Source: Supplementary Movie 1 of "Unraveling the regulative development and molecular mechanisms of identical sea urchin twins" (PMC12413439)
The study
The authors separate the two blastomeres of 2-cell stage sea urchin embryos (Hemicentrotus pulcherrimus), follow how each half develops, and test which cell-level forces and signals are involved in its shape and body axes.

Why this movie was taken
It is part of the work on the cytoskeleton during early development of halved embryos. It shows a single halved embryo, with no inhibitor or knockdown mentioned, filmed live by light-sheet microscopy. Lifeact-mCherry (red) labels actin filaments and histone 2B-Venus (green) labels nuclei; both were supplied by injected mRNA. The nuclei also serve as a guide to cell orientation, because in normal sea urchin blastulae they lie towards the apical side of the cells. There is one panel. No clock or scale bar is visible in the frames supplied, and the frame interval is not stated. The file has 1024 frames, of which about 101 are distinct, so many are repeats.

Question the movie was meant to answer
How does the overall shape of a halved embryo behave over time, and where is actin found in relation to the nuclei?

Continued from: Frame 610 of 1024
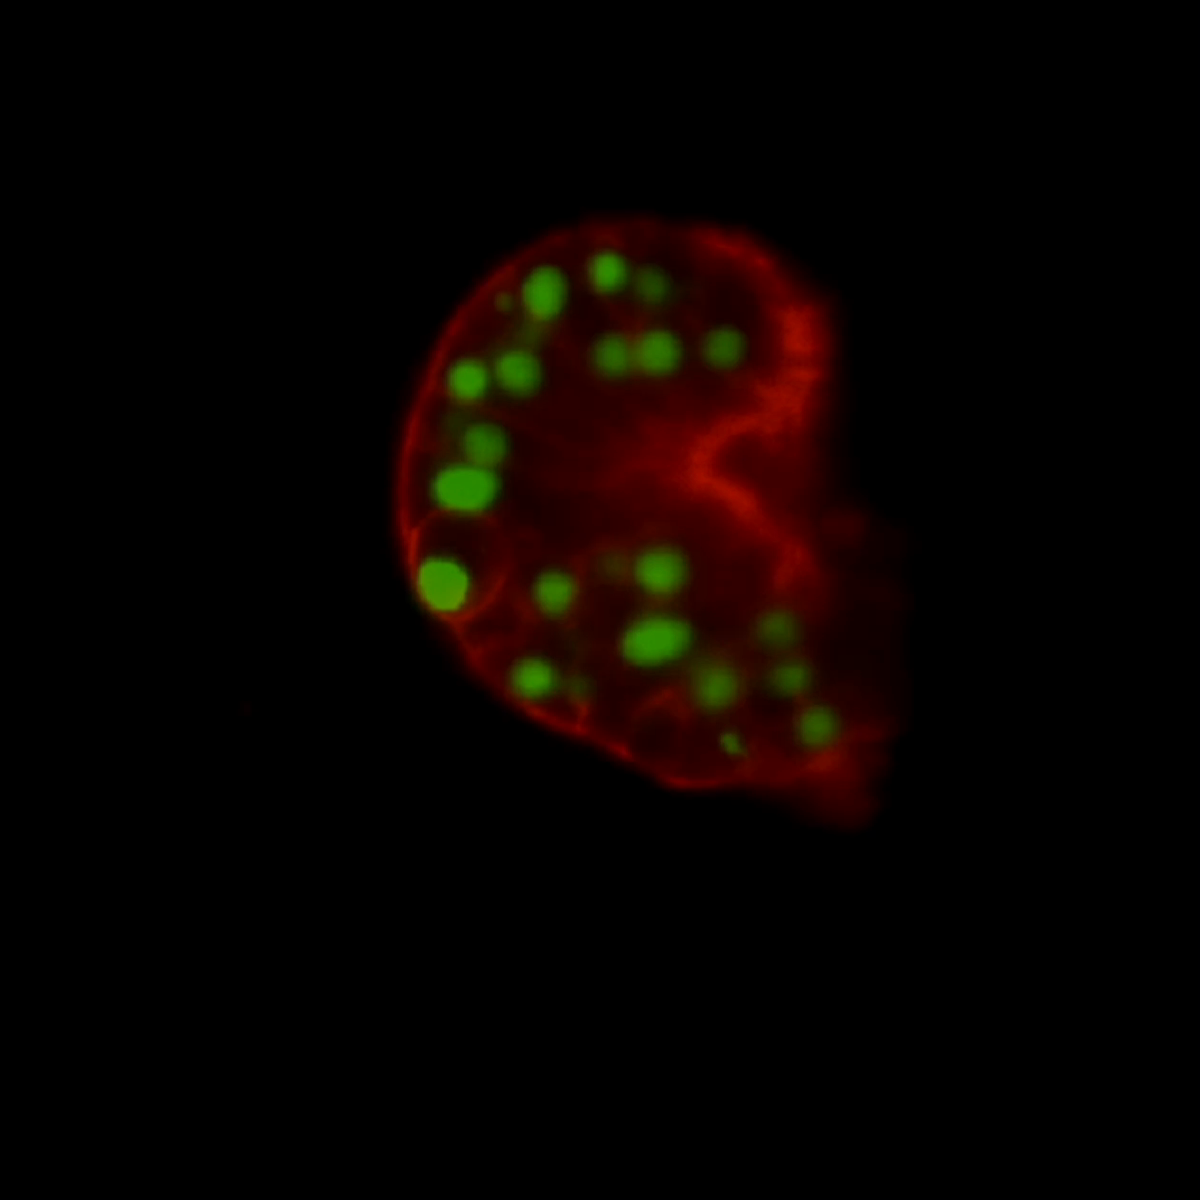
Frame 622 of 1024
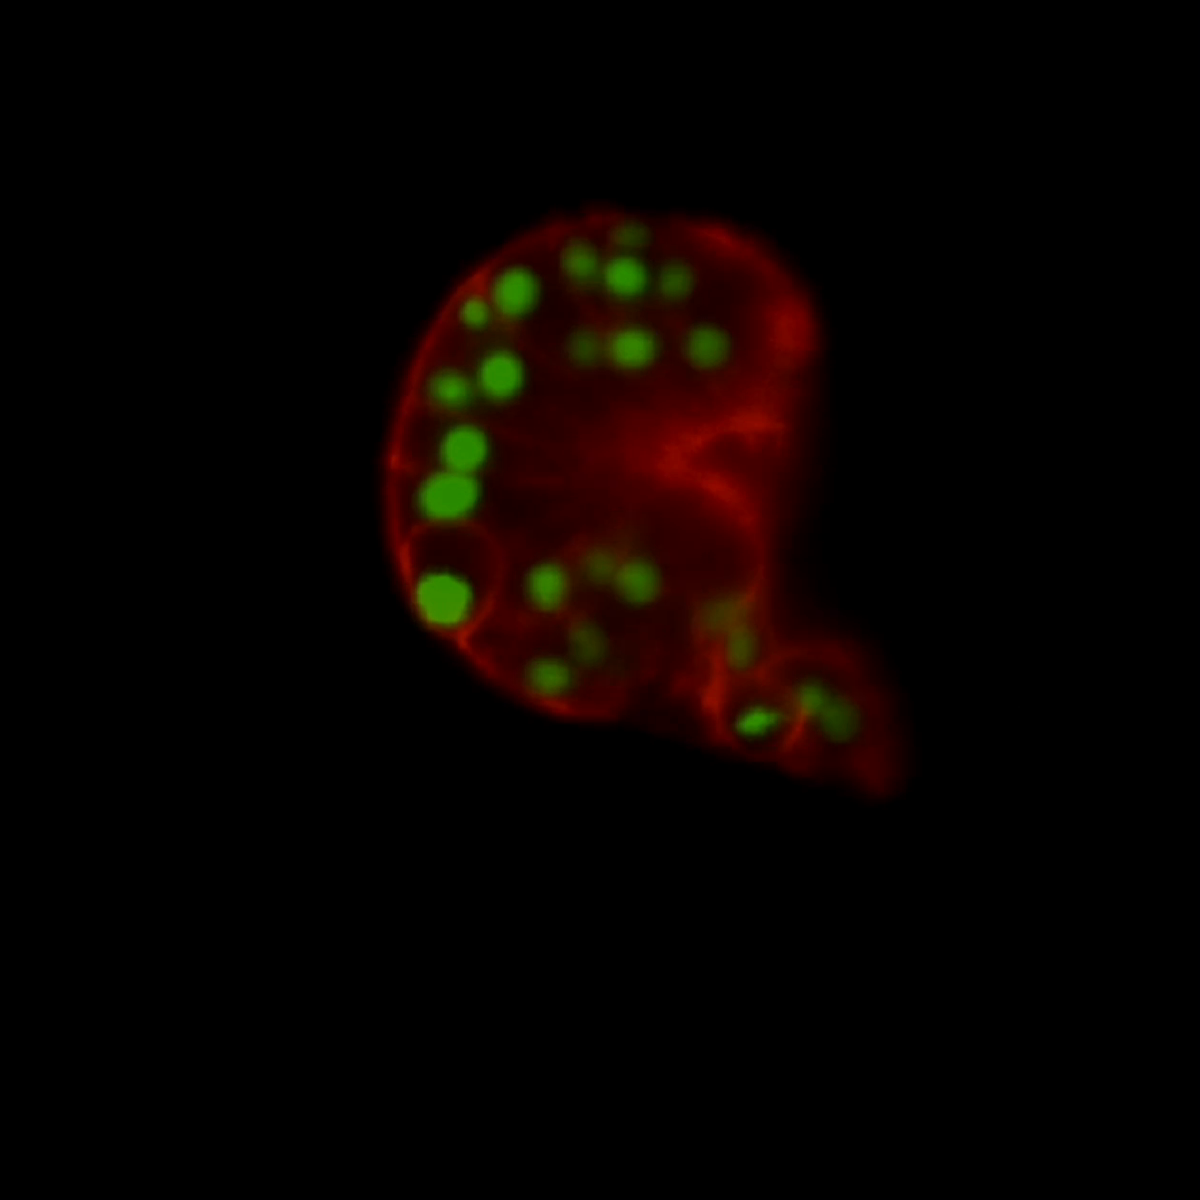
The half embryo's main body rounds up around a smaller notch, while the ragged end of the lower arm now stands apart as a knob of rounded cells. The notch's lips lie closer together but remain unsealed. Upper-arm nuclei keep nearly the same pattern, so some of this narrowing is probably real curling. The lower arm, however, loses its large oval nucleus from view between consecutive time points, so tilt or depth probably exposed the knob.

Lifeact still marks the notch, with faint strands toward the convex row of nuclei, but the thick band is dimmer relative to the convex cortex and breaks from the patch on the upper arm's end. Basal tension may therefore be concentrated at the notch.

In the knob, an actin-outlined round cell holds a compact chromatin bar, consistent with a metaphase plate, though pyknosis is possible. The convex-side cell keeps its clear actin ring around compact, off-centre chromatin and remains undivided, so there is still no sign that it has completed mitosis.

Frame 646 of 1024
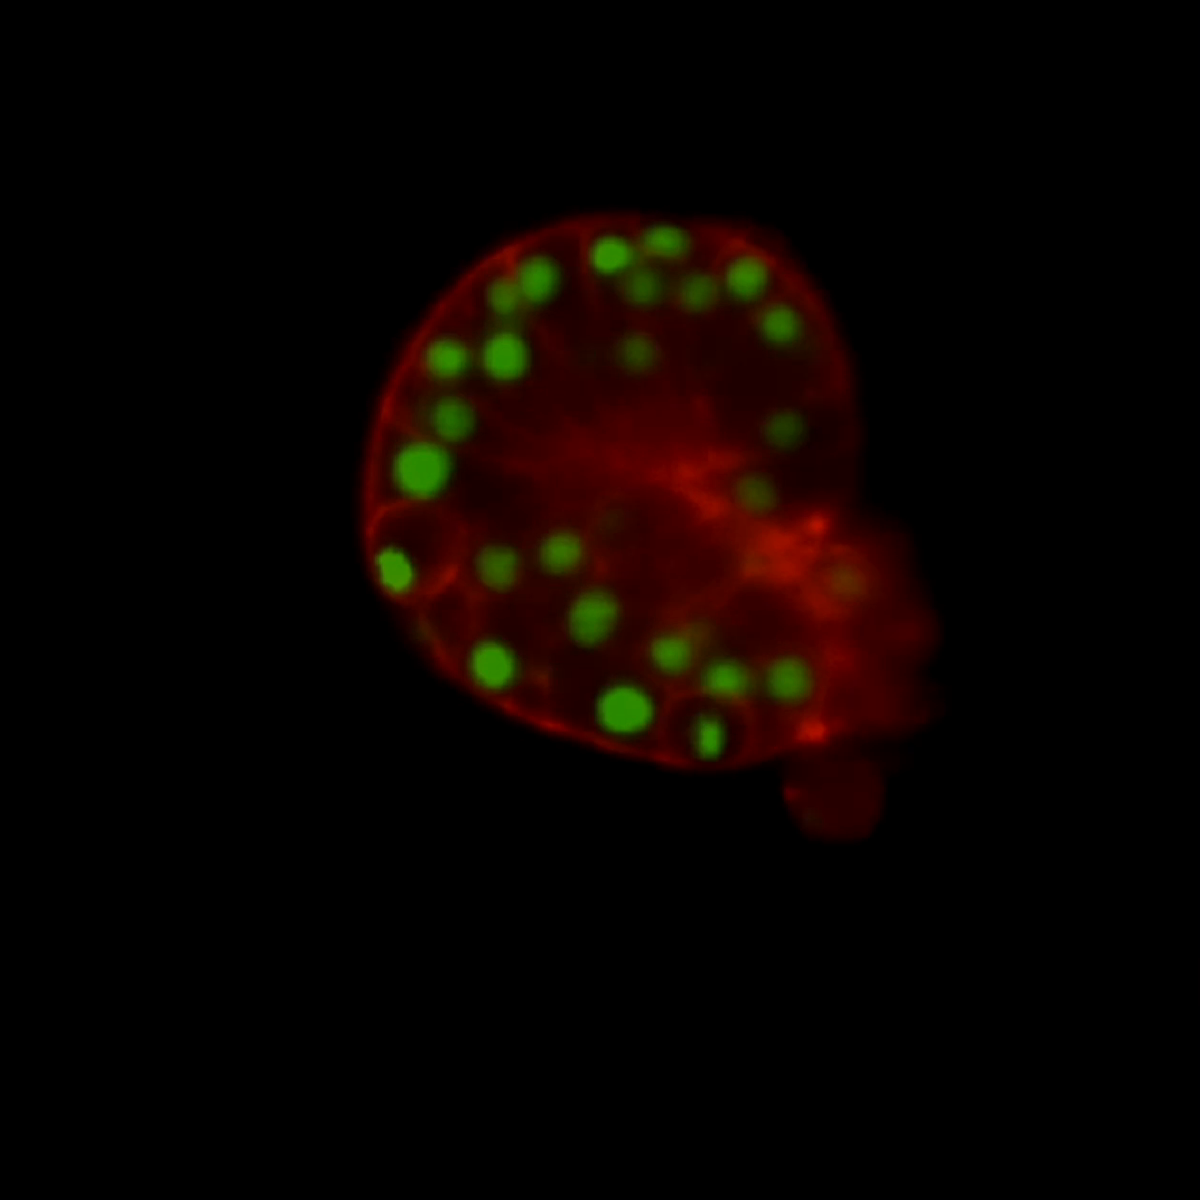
The half embryo changes from an open curl to a nearly round body, as the notch's two lips come together. The open Lifeact V first collapses into one streak, then breaks into patches. Nuclei now continue around the upper arm's end and outside this actin, toward the lower arm. The actin therefore lies largely inside a ring of nuclei, with faint strands fanning outward. That arrangement fits basal ends gathered in the interior while apical sides face out, and it strengthens the case for basal contraction drawing the arms together.

The knob, which I described as standing apart, merges into a smooth lower margin beneath an actin line. A large nucleus reappears in the lower arm at the same moment, so the knob's separateness was probably in large part a matter of depth. Closure is unproven, because actin-rich, loosely organised material still fills the ragged end and a rounded body without a visible nucleus protrudes there.

The knob's round cell keeps condensed chromatin, which looks broad and then narrows to a bar perpendicular to the surface. If it is a metaphase plate, division would place both daughters within the sheet, but no separation is seen.

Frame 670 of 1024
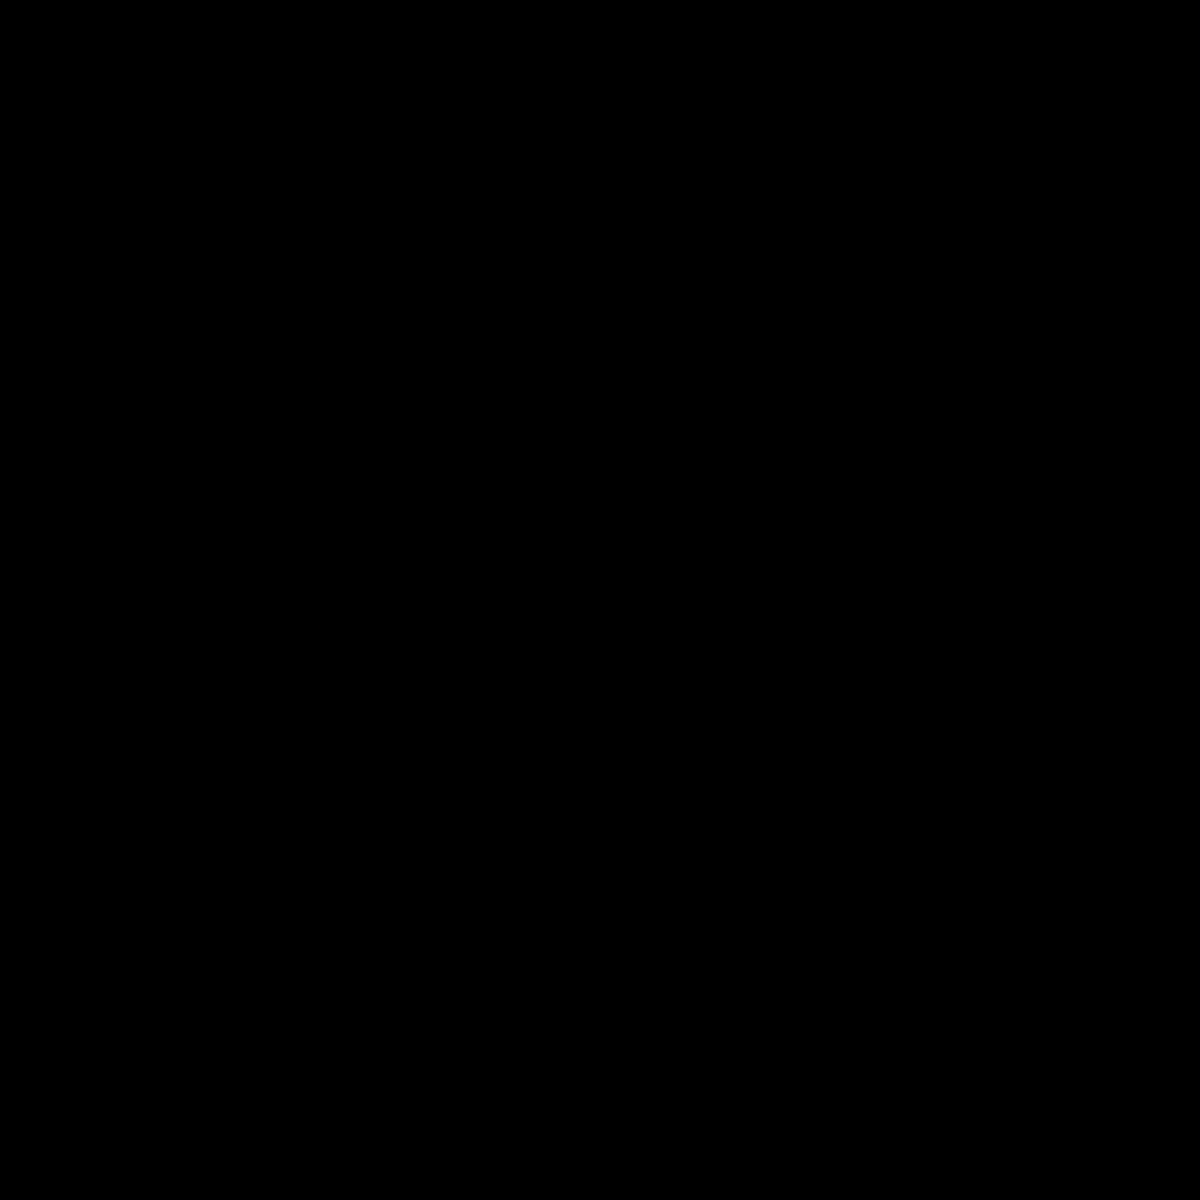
The half embryo rounds up further in one last visible step, and its ragged end becomes better bounded. A smooth Lifeact arc now caps the lower arm, leaving dim, loose material outside, so the organised sheet may be excluding cells that failed to integrate. Inside, the actin patches become a broader, smoother wedge. Nuclei line the outer flanks, with others deeper in the lower arm, so basal actin drawing the arms together remains plausible, but a sealed closure is not shown.

On the convex flank, the actin-ringed cell gives way to a faint nucleus protruding past the margin beside a small dark hole. It may be being extruded, which would weaken my mitosis reading, although a depth change could do the same. The chromatin bar in the lower arm is gone from view; two adjoining nuclei near its former place could be its daughters, but the body turned as well, so division is not shown. A compact nucleated body appears outside the ragged end.

The section then goes blank, up to the current frame, so it says nothing about the embryo's fate.

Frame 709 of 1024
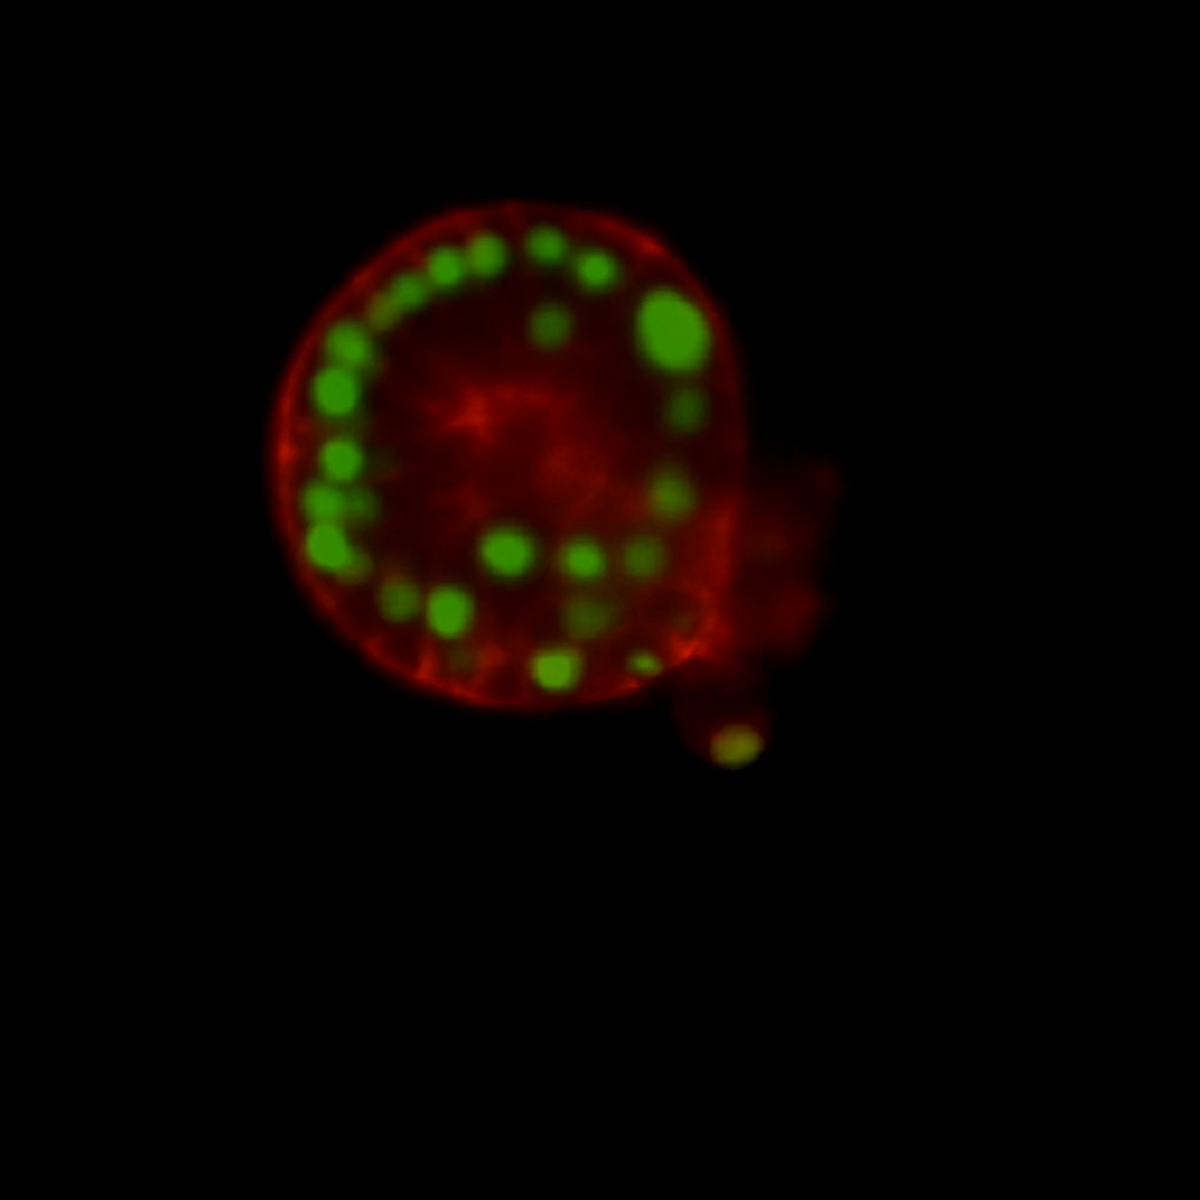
The half embryo is now a closed, round body in this section, with no notch or separate arms. A continuous Lifeact outline encloses nuclei nearly all the way round, so apical cortex faces outward as in a normal blastula. The blank gap hides how it sealed and may include a turn, so other planes could still be open.

Inside, a central actin streak breaks into a star-shaped focus and a fainter patch, with strands fanning outward. These are probably basal ends meeting around a narrow or collapsed cavity; no clear blastocoel is seen. The concave face has thus ended up inside, supporting inward curling.

At the former ragged end, actin firms into a straighter edge, while the nucleus in the loose material outside disappears and that material dims. The sheet is probably excluding unintegrated cells. Several nuclei there still lie deep, so alignment is incomplete. One oversized nucleus persists undivided, perhaps polyploid or two overlapping nuclei.

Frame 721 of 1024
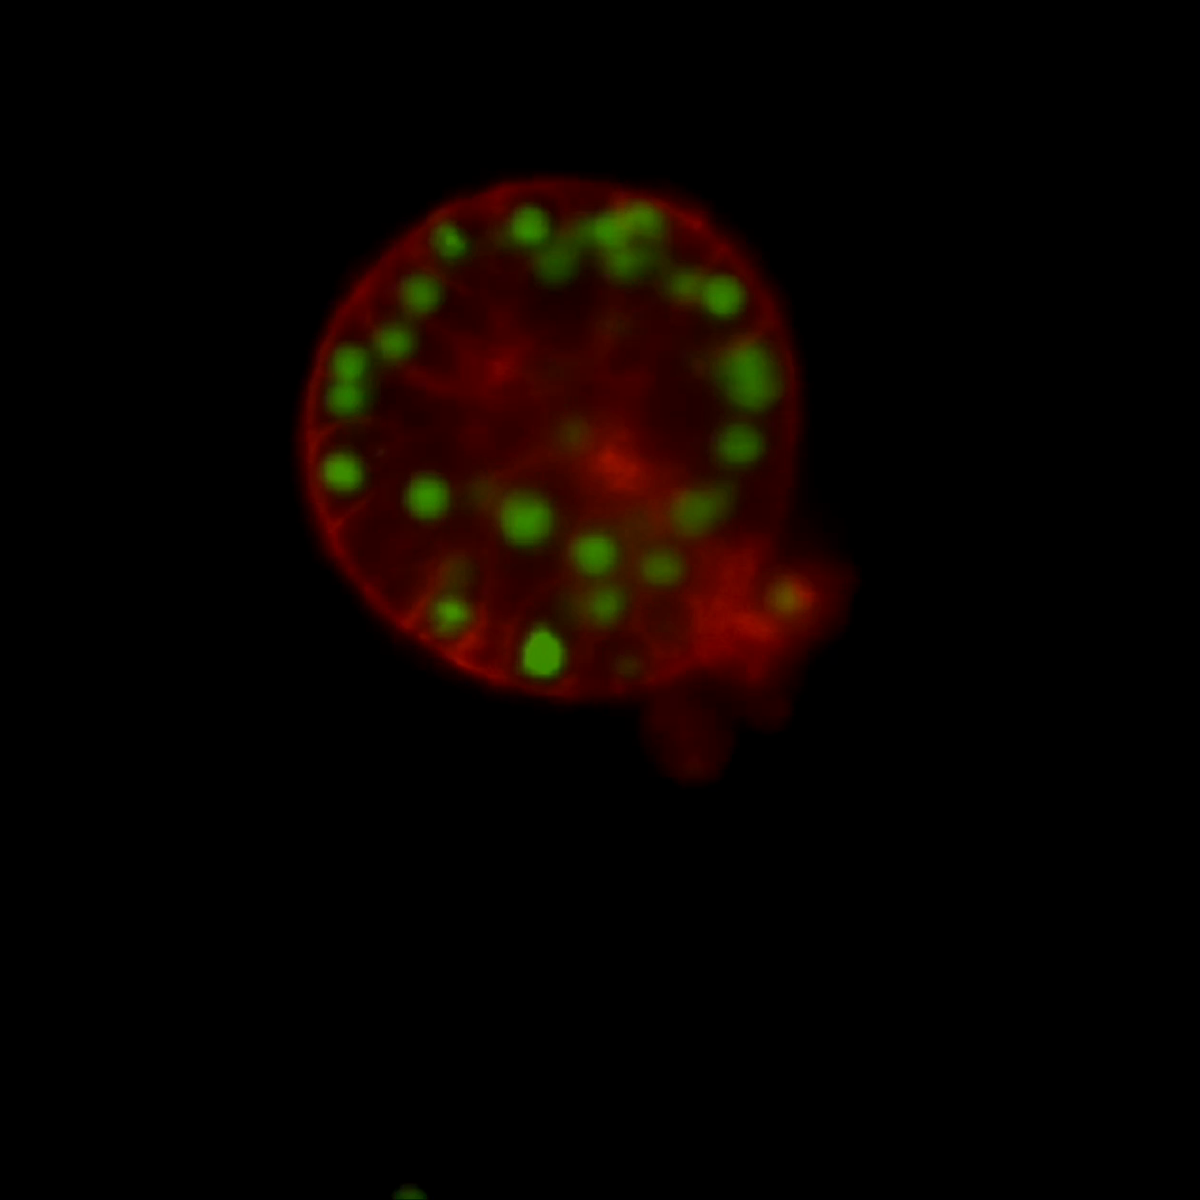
The half embryo keeps its closed, round form in the next section as well, so closure in this plane now looks more than momentary. Lifeact still encloses most nuclei as a continuous apical outline. The star-shaped inner focus fades while actin strengthens in a patch nearer the former ragged end, with faint strands still running toward the periphery. Basal ends probably still meet around a narrow cavity, but no open blastocoel is visible. The embryo turned by about 15° in the plane, which explains part of the reshuffling of nuclei.

The lower flank remains disordered: a line of nuclei lies well inside the surface, with lateral borders visible outside it, so these cells are either seen obliquely or not yet aligned.

At the ragged end, the firm actin edge becomes a diffuse mass continuous with loose material that again holds a nucleus. My claim that the sheet was excluding these cells was therefore too strong; they remain attached. The oversized nucleus, if the same one, looks smaller and dimmer, probably from depth, which weakens polyploidy.

